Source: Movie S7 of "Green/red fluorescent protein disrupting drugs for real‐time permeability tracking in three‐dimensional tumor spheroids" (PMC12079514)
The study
The authors grow three-dimensional tumor spheroids from cells that express fluorescent proteins, add small-molecule enzyme inhibitors, and use automated live fluorescence microscopy to ask whether the signals can report how drugs enter the spheroid.

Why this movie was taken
It is one of three drug movies of a co-culture spheroid. Mouse liver cancer cells (SK-136, tdTomato, red, shown as orange) were seeded 2:1 with mouse 3T3 fibroblasts (ZsGreen, green) in a round-bottom low-attachment well and grown for 96 h; the model is designed to have a green fibroblast core surrounded by cancer cells. The caption names the drug as neratinib, a covalent EGFR inhibitor, used at 0.03 mg/mL in this experiment. Single panel, one spheroid, LionHeart automated microscope. The caption lists GFP and brightfield channels and also a red signal; brightfield is not evident in the two frames seen. The printed clock runs from 0:00:00 to 5:29:12 (h:min:s) over 17 frames, about 20 min apart. Scale bar 1000 µm. No untreated spheroid is shown.

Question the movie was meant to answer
Do the red and green signals of the spheroid change over time with the drug, and if so, where and when?

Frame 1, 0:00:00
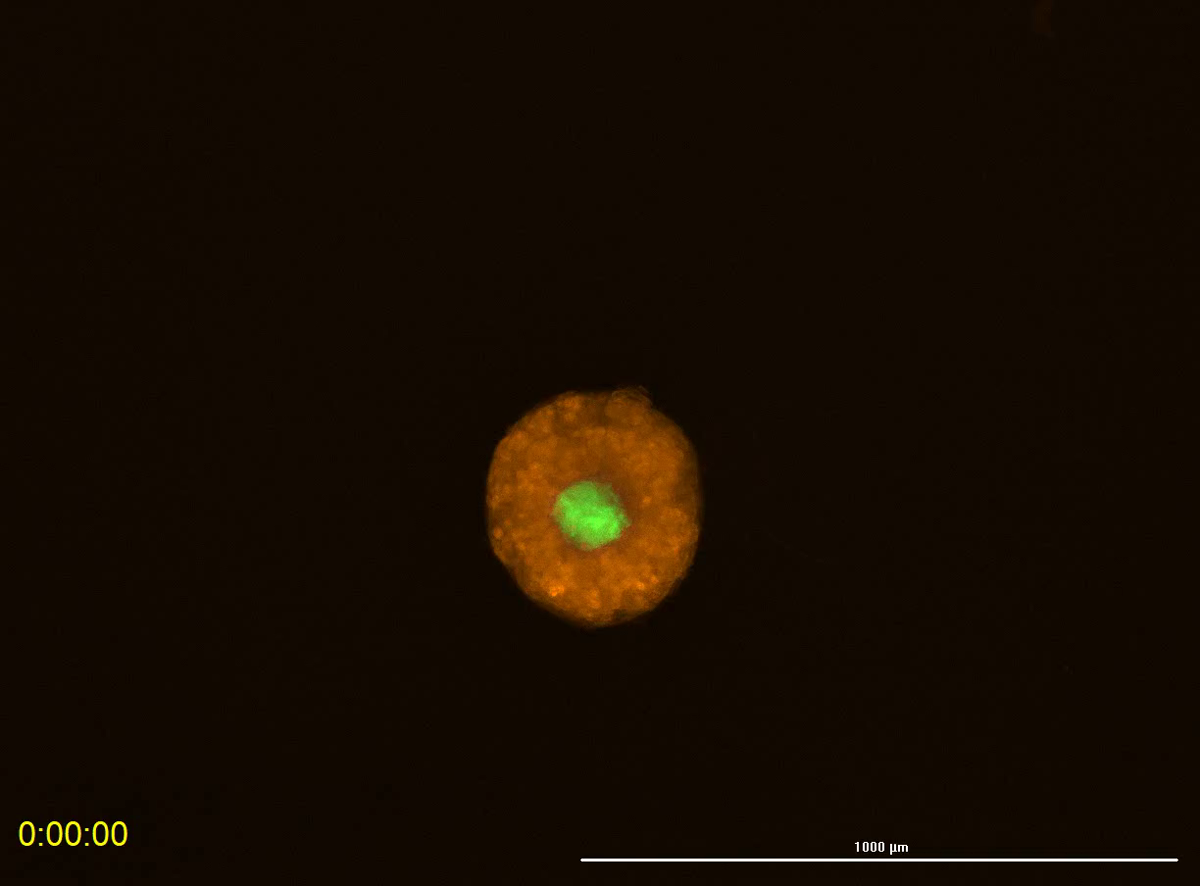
The two cell types have sorted themselves into a miniature tumor: ZsGreen 3T3 fibroblasts form a compact core, about 120 µm across, inside a continuous shell of tdTomato SK-136 liver cancer cells, making a body roughly 360 by 400 µm. In other co-cultures, such sorting follows differences in adhesion and contractility, with the more cohesive, contractile cells, often fibroblasts, pulling inward; that probably built this core during the 96 h of growth.

Both reporters are made inside the cells, so their signal depends on cells staying intact and continuing to make protein. Neratinib must diffuse in from the medium, meeting the cancer cells first and the fibroblasts last. It covalently blocks EGFR and related HER receptors, damping growth and survival signalling, and at 0.03 mg/mL (about 50 µM) it is far above the doses that usually inhibit its targets, so off-target toxicity is plausible. The test is whether signal is lost from the outside inward.

At clock zero the spheroid looks intact. The shell is tightly packed with a mostly smooth edge, apart from a small, loose-looking bulge on one side, and the core is bright and sharply bounded. The dimmer tdTomato around the core may reflect light scattering or fewer cancer cells there, so it is not evidence of death.

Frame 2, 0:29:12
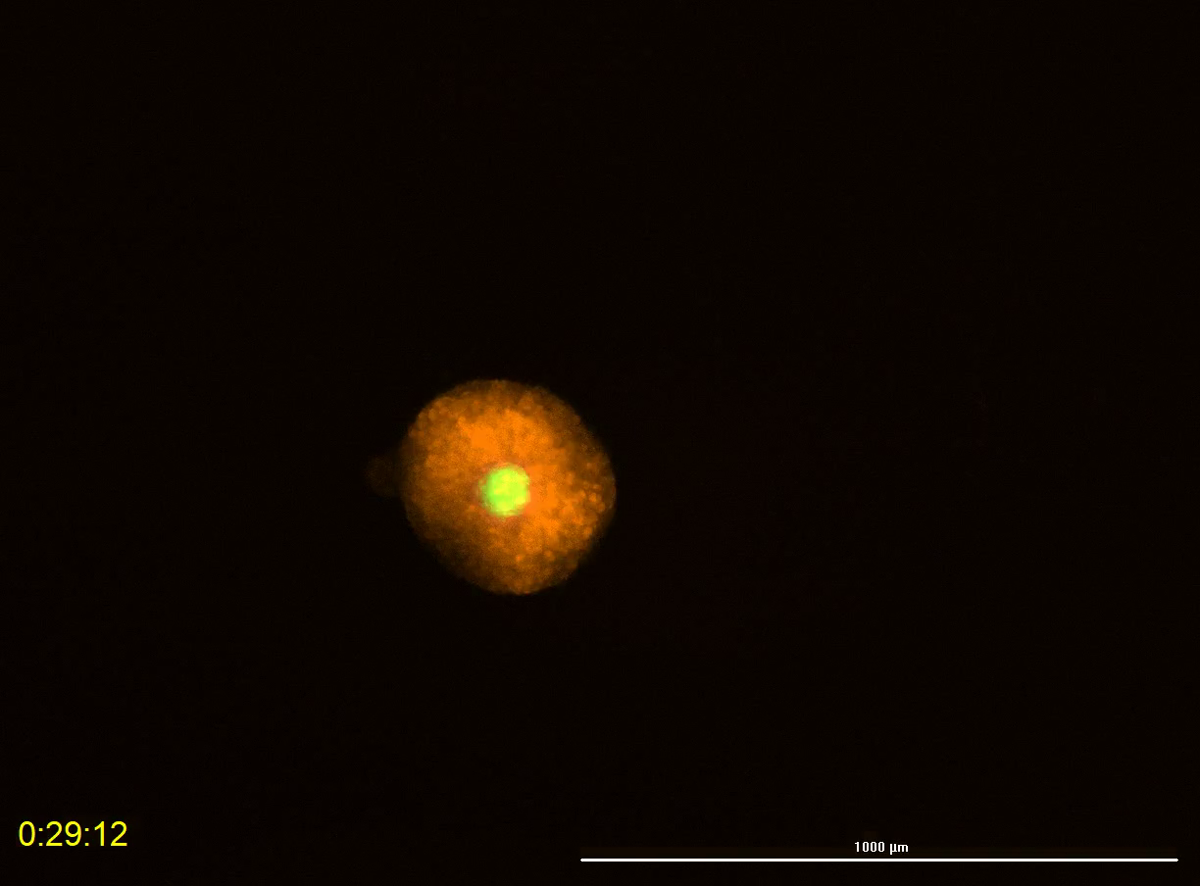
The spheroid has probably rolled and resettled in its round-bottom well rather than responded to neratinib. It sits about 150 µm from its earlier position, its outline is now nearly round (about 360 µm), and a faint tdTomato lobe hangs off a different side, perhaps the earlier bulge seen from a new angle. Handling of the plate, possibly to add drug, could have moved it: spheroids given two other inhibitors also shifted over these same minutes.

The ZsGreen core looks about 80–90 µm wide instead of 120 µm. Real shrinkage of that size would remove more than half its volume within half an hour without visible collapse of the shell, so a different view or focal depth of an uneven core is more likely, although some fibroblast contraction is possible.

The cancer cells have not clearly gained tdTomato: the total changes by less than 10%, while the signal over the core doubles and the rim dims. The two companion spheroids show the same inward shift of brightness at this time point, so a shared change of focal plane is the best reading. The core's mixed signal then comes from cancer cells above or below it rather than from fibroblasts acquiring tdTomato, and the dimmer but continuous rim is not outside-in killing.

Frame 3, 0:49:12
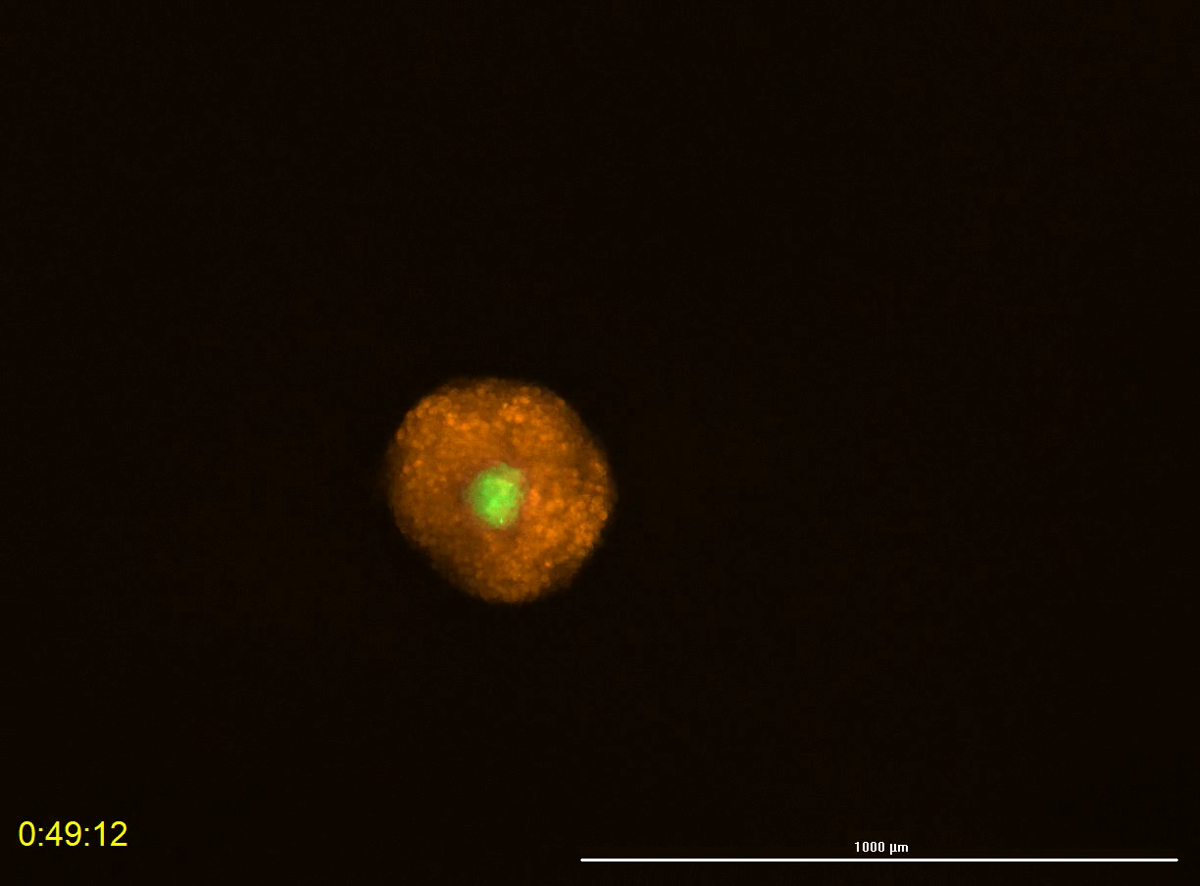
The spheroid has stayed in place and kept its organization of ZsGreen fibroblasts inside a continuous tdTomato shell, so neratinib has not visibly dismantled either compartment. The core now spans about 95 by 110 µm, up from 80 to 90 µm. Fibroblasts could hardly rebuild that volume in 20 minutes, which strengthens the view that the earlier shrinkage was mainly a change of view or focal depth.

The cancer cells have kept their tdTomato, although its distribution has evened out. The excess over the core falls by about a third, the rim brightens and many rim cells stand out more sharply, while the total outside the core is unchanged. This reverses the previous step, as expected if the focal plane has returned closer to its first setting. Drug entering from outside should instead dim the rim first. The core's mixed signal faded along with the overlying tdTomato, as expected if it came from cancer cells above or below it.

The side lobe is no longer distinct, and the outline is about 5% wider. The lobe may have turned behind the body or merged with it; slight loosening or swelling of the shell is possible but unproven.

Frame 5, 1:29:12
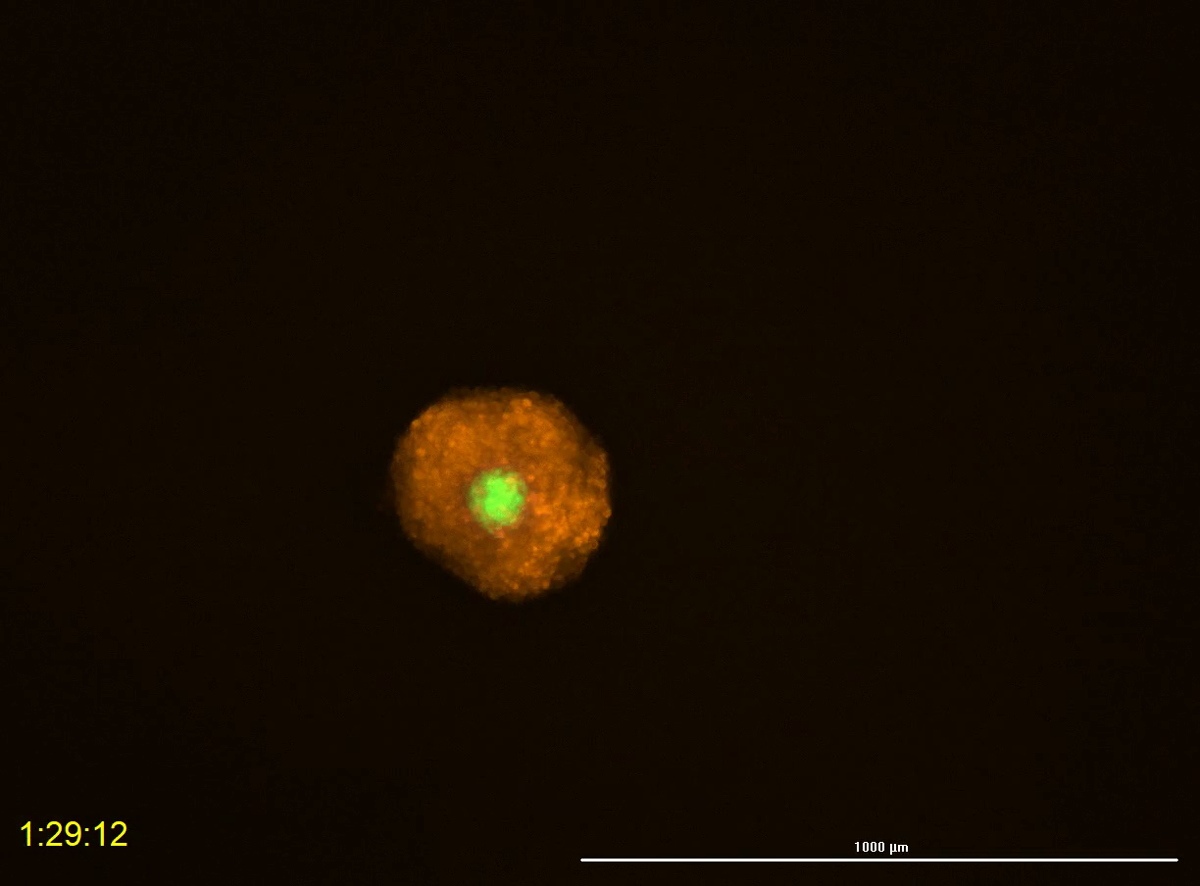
The spheroid appears to be drawing in slightly, while both cell populations keep their reporters. Its outline narrows from about 380 µm to 360–370 µm, most of it within the first 20 minutes, and the body stays in place; this argues against the progressive swelling I considered earlier. Cell contraction or water loss could compact it, though a small tilt or refocus could also account for a change this size.

The shell keeps its shape as it narrows. The flatter side was already there, the edge is hardly rougher than before, and the cancer cells that stand out along the opposite rim still hold tdTomato; none visibly detach. The shell's total tdTomato falls by only about a tenth, most of it during the narrowing, so there is not yet a clear toxic response to neratinib.

The fibroblast core, now about 95–100 µm across, shows brighter ZsGreen, so its cells are not losing reporter. Slight packing could concentrate the protein, but the background brightened too, so an imaging contribution is likely.

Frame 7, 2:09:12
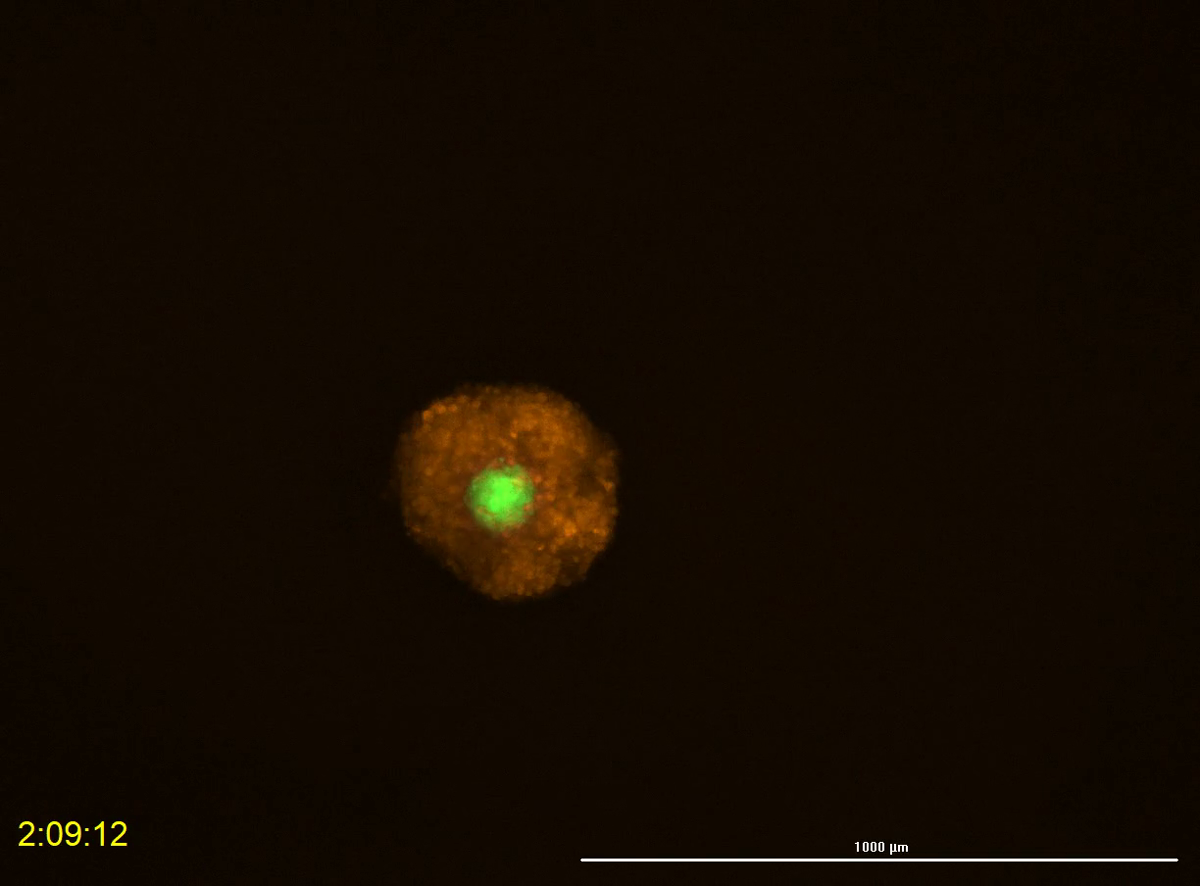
The cancer-cell shell is losing tdTomato unevenly while the fibroblast core keeps its ZsGreen, the first sign that the two populations may be diverging. The shell dims at each of the two time steps, and by 2:09 it is patchy: darker gaps open near the rim where cells had protruded and between the core and the flattened side, next to still-bright clusters.

tdTomato usually lasts many hours, so blocked EGFR signalling could not remove it this fast by stopping synthesis. Leakage from damaged cells or local loosening of the shell could, but focus drift or bleaching might contribute, and this signal has fluctuated before. Bright cells persist at the rim, so there is still no clean outside-in front.

The core now spans about 105–110 µm and looks less mixed, probably because dimmer cancer cells overlie it or the focus shifted, rather than because fibroblasts grew. The outline holds at 360–370 µm, so the slight drawing-in did not continue.

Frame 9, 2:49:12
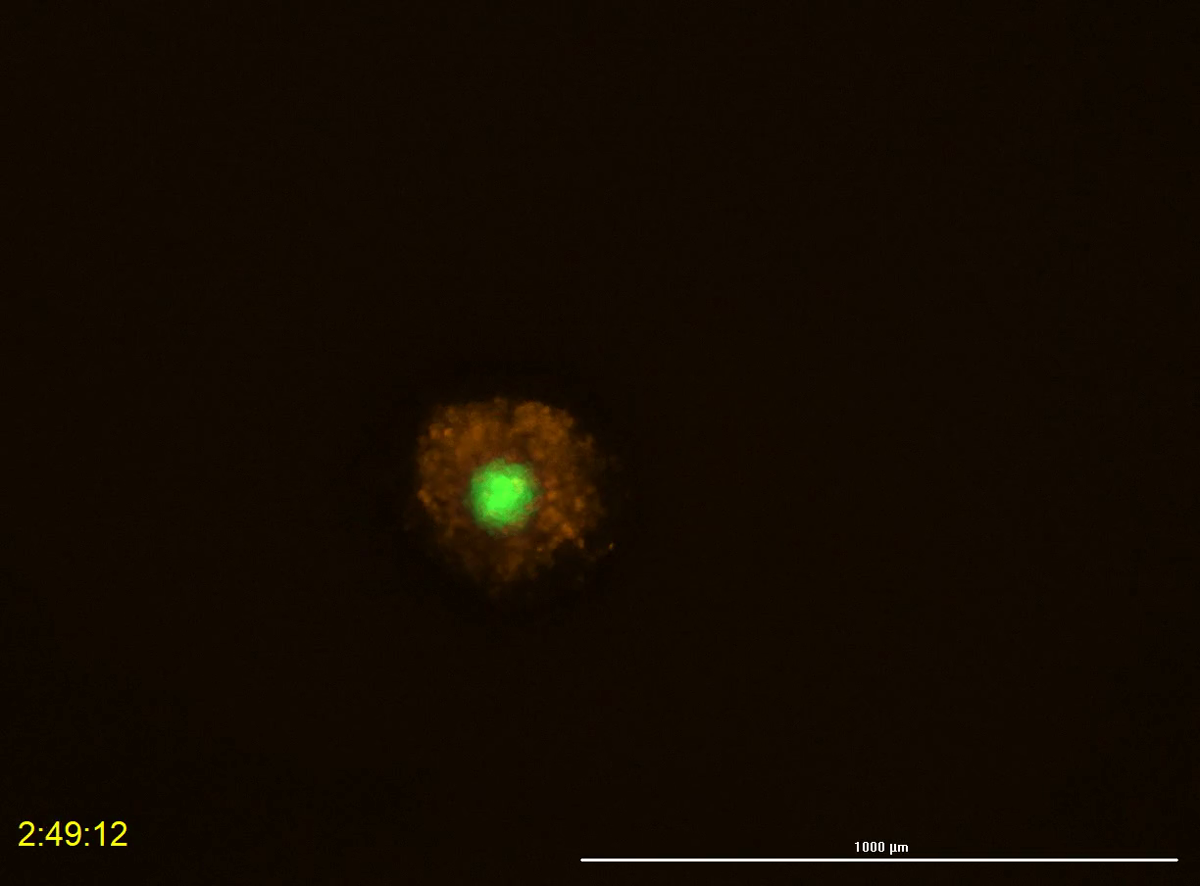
The cancer-cell shell is now losing tdTomato from its outside inward, the pattern expected if neratinib damages the first cells it reaches. The labelled outline falls from about 365 to 300 µm, mostly in the first 20 minutes, erasing a rim some 30 µm deep, roughly two cell layers. The outer zone loses about 60–80% of its signal, the shell next to the core only about 40%. The edge turns ragged, and loss is heaviest on the side where gaps had opened.

Contraction should pull cells inward and concentrate tdTomato, yet the shell dims, the core stays put, and a lone bright cell or fragment marks the former edge. Outer cells therefore probably lost membrane integrity and leaked their reporter, or detached. Bleaching should not strip the rim preferentially. The dark ring around the body lies outside its former edge, so it is an imaging effect rather than dead cells. This strengthens the damage reading of 2:09, where I saw no clean front.

The fibroblasts' ZsGreen brightens further, and the core shows across about 120 µm as the shell fades. The emptied cancer cells probably veil it less; the fibroblasts themselves may be shielded or less sensitive, or may simply retain their reporter longer.

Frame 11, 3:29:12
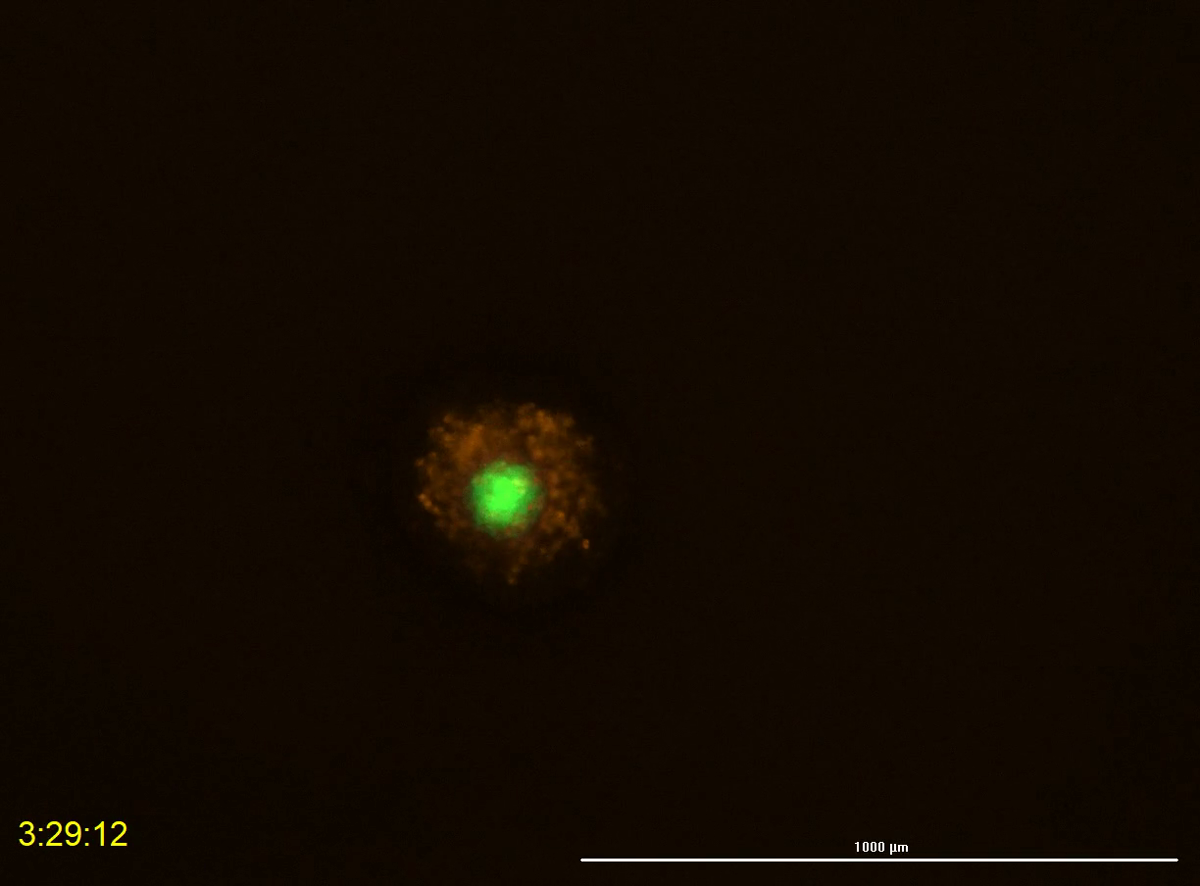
The cancer-cell shell is losing tdTomato more slowly, and its boundary is barely receding. About a quarter of the remaining signal goes in these 40 minutes, against more than half in the previous 40. The labelled outline narrows only from about 300 to 280 µm, but over both 20-minute steps the continuous signal thins into separate bright clusters with widening dark gaps. The outer zone still loses about twice the fraction lost next to the core, so the inward gradient persists without a clean advancing line.

Neighbouring cancer cells probably differ in how long their membranes hold: some leak their reporter while others, including some at the exposed edge, still retain it. Uniform bleaching would not favour individual cells, though a focus change could sharpen the clusters. The lone cell or fragment outside the labelled body persists at 3:09 but is gone by 3:29, either leaked or drifted away.

The fibroblast core keeps bright, steady ZsGreen across about 120–125 µm. Drug may still have reached it, since retained reporter does not show that neratinib is absent.

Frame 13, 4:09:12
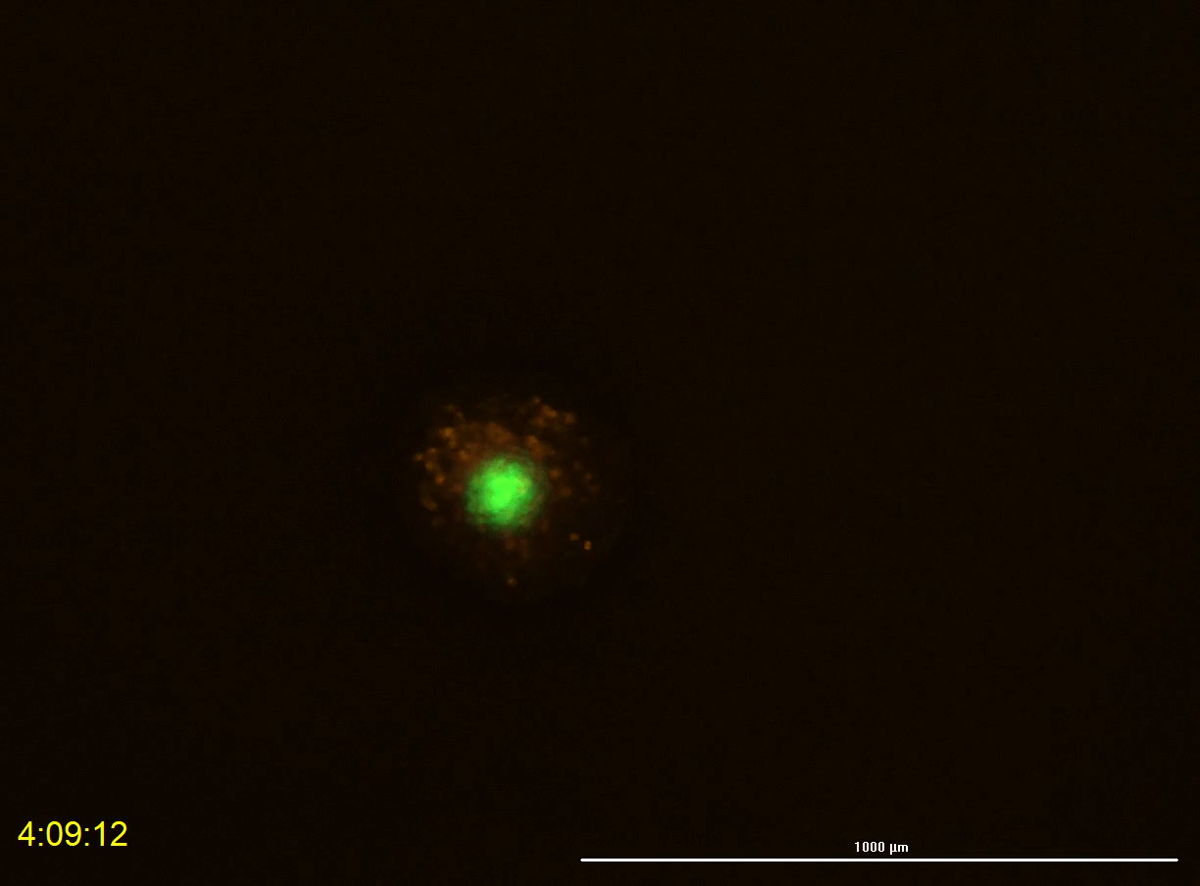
Most of the cancer-cell shell has now lost its tdTomato, probably because cells leak the protein and die in place. The loss quickens again, halving the remaining signal over the two steps: clusters break into scattered single cells and fragments, and nearly half the shell around the core goes almost dark. Several isolated bright cells at the far edge keep their positions while their neighbours fade, and a faint round outline, roughly 380 µm across, remains. This favours leakage over detachment or contraction, and neither bleaching nor defocus readily explains such one-sided loss.

The only continuous tdTomato patch lies against one side of the core. Deeper cells there may be better protected, but bright cells also persist at the exposed edge, so depth alone does not set survival.

The fibroblasts keep bright ZsGreen, with no sign that the core is dispersing. Its dense part keeps the same width, and only its faint margin shows a little farther out, taking the visible core from about 123 to 129 µm. A fading veil of cancer cells would uncover that margin, and a slight refocus could soften it; swelling is not needed to explain so small a change.

